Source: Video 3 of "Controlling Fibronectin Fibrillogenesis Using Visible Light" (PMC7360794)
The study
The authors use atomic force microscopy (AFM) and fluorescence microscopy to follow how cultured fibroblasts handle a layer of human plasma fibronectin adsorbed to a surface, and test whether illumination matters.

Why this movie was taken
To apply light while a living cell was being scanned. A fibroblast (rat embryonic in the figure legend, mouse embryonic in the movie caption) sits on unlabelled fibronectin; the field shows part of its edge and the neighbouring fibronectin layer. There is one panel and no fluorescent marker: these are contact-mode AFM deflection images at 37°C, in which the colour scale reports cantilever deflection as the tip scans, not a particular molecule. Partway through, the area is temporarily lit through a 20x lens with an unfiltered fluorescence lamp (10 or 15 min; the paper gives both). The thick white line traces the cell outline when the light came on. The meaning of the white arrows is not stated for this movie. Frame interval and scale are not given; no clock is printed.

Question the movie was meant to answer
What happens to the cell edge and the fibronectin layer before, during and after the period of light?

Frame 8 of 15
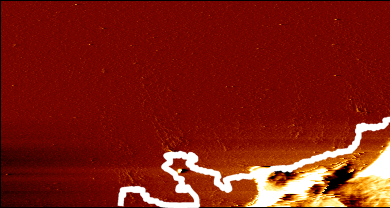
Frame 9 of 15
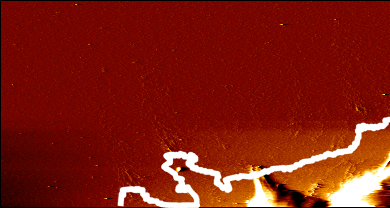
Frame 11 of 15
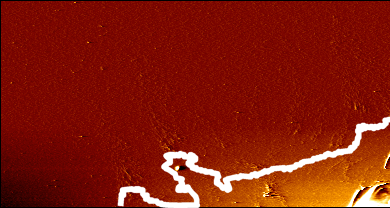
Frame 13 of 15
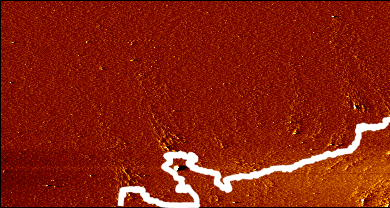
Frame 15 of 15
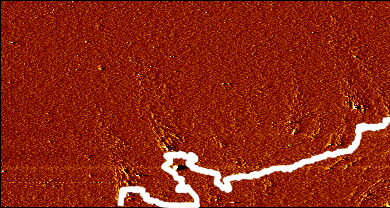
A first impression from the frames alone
A second set of ridges runs across the outer tracks and roughly along the edge of frames 7-8. Fine oblique lines appear on ground uncovered after the light and keep their places through frame 15. They run steeply across the tracks outside the cell and roughly parallel to the retreating edge. Pulling straight back toward the body would not predict this. They could be matrix shaped beneath edge-parallel actin bundles, residue shed at successive edge positions, or ridges scraped by the tip. If they are fibronectin, the layer contains two fibril populations made by different parts of the cell.

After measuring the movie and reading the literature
Fixed ridges remain where the cell departed
In one filmed cell, faint fixed ridges stay on ground it uncovered after the light; they look like ordinary marks or residue of its last attached parts, but what they are made of and what made them was not tested.

The deciding tests are missing: no fibronectin, membrane or actin stain, no height or retrace image, and no rotated scan of this corner. What follows is one cell in one movie.

When a fibroblast retracts over adsorbed fibronectin, traction at adhesions can draw the layer into nanofibrils that the AFM tip finds on bare ground. The first reader saw a second set of ridges on ground vacated after the light and suggested two fibril populations.

Seen: the ridges are real. Two of three vacated patches exceed all 300 random placements on cell-free layer in coherence and energy, and the known left fibrils pass the same test; the centre patch shows none. Margin ridges follow substrate drift from frame 9 to 15. Corner ridges appear only from frame 13, since cell still covers that ground in frames 11-12.

The geometry is less special than claimed. Outer relief is already a fan: mostly 108-143 degrees on the left, mostly 58-66 in the middle and near the margin. The ridges cross the left tracks but nearly continue the fan on their own side. Seven of eight segments lie within 20 degrees of the measured edge range (27-45); five of eight lie within 20 degrees of the last cell arm, which Figure 3A shows at about 46 degrees at 60 min, with a relief band at about 47 degrees on its footprint at 76 min. The count slightly favours the edge, but that target is wider, and an arm's sides and its likely pulling axis are one line. Edge-parallel ridges therefore do not exclude ordinary traction. Neither cause was tested.

Scraping is unlikely, because the cell-free layer has no such ridges. Residue remains the main rival: debris beside the edge in frames 8-10 mostly disappears while ridges persist, but stuck membrane is not excluded, and retraction-fibre footprints are known.

One by-product matters. The white line keeps identical pixels, yet the substrate shifted 19 px between frames 4 and 8 and 22 px by frame 15, roughly 1.3 um by my scale estimate. In late movie frames it is not the true light-on edge, and some ridges drawn outside it lay under the frame-4 cell. Figure 3B may be partly re-registered, so this does not overturn the paper.

The paper says fibrils do not extend beyond the light-on edge; its height map covers only the left box. Figure 3A pictures the right-hand ridges without comment in the passages read. Two populations is neither shown nor excluded. Footprints of the last attached cell parts is my best reading, at about 55%.

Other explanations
1. Residue or membrane shed at successive edge positions, with no matrix change (about 25% as sole cause). For: broken staircase relief fringes the edge in frames 8-10, remnants remain in frames 11-12, and 7 of 8 segments fit the edge range. Against: much of that fringe is gone by frames 11-13 while ridges stay; firmly stuck residue is not excluded. Missing test: membrane stain.
2. A distinct fibronectin population under edge-parallel actin bundles (about 12%). For: the same 7 of 8 segments. Against: no actin or fibronectin data; an arm axis gives similar angles; outer relief already reaches 58-66 deg. Missing test: actin and fibronectin stain.
3. Ridges scraped by the tip (about 5%). For: contact mode, and the paper shows scanning at 1-3 nN rearranges unexposed fibronectin. Against: the cell-free layer has none; ridges are oblique to the horizontal fast axis; exposed fibronectin needs more force. Scan force for this movie was not found, and there is no rotated scan.
4. Display or noise artefact (about 3%). The display changes at frame 13, but margin ridges exceed background already in frames 11-12. The corner set is seen only under the new display, so this defence does not cover it; there the cell had covered the ground before.

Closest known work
- Nearest opened: PMC7360794 (the source; passages and figures). Same: fibrils exposed by retraction, seen in AFM deflection; the vacated-ground ridges are pictured in Figure 3A. Left as new: that they are stable, their orientation, and that the movie's line is not registered to the substrate.
- PMC10920918 (passages opened). Same: retracting cells leave integrin-anchored retraction fibres, "footprints". Differs: fluorescence, other cells, no light stop, no edge-parallel set in the passages read.
- PMC4796868 (passages opened): rat embryonic fibroblast adhesion and migration on fibronectin; nothing on vacated-ground ridges in the passages read.
- Gudzenko and Franz 2015: not opened (a guessed id was not in the open collection; searches did not find it). Known only through the source, which cites it for stepwise fibril extension during retraction and for telling nanofibrils (about 10 nm) from cell structures (>60 nm) by height. It may already show such ridges.
The title-and-abstract searches returned no paper on edge-parallel fibronectin ridges left by a retracting edge; that is a limited search.

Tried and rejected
- Correlation without drift correction gave near-zero match for frames 8-9; shift-searched matching recovered it, but frame 8 stayed weak (0.31, offset (4,4) against (3,3) for the outer fibrils).
- A +-6 px search failed for frames 3-4 even for known fibrils, so it counted for nothing; a +-25 px search found the 22 px offset. Frames 1-2 did not register by that patch search; frame 2 did against frame 8 by the upper field. Direct matching of frames 1-2 to frame 4 gave no usable offset (0.08-0.10).
- Coherence in frames 11-12 failed for the known left and right fibrils, so it is a weak test there.
- Edge fits for frames 11-12, and for x<350 in frames 7-8 (-63, -57 deg), followed other contours and were not used; so no edge angle exists for the time the corner ridges were uncovered.
- Coincidence of margin ridges with frame-8 edge fragments: they lie some pixels apart, so not claimed.
- Vacated centre patch: coherence 0.065, no ordered ridges.

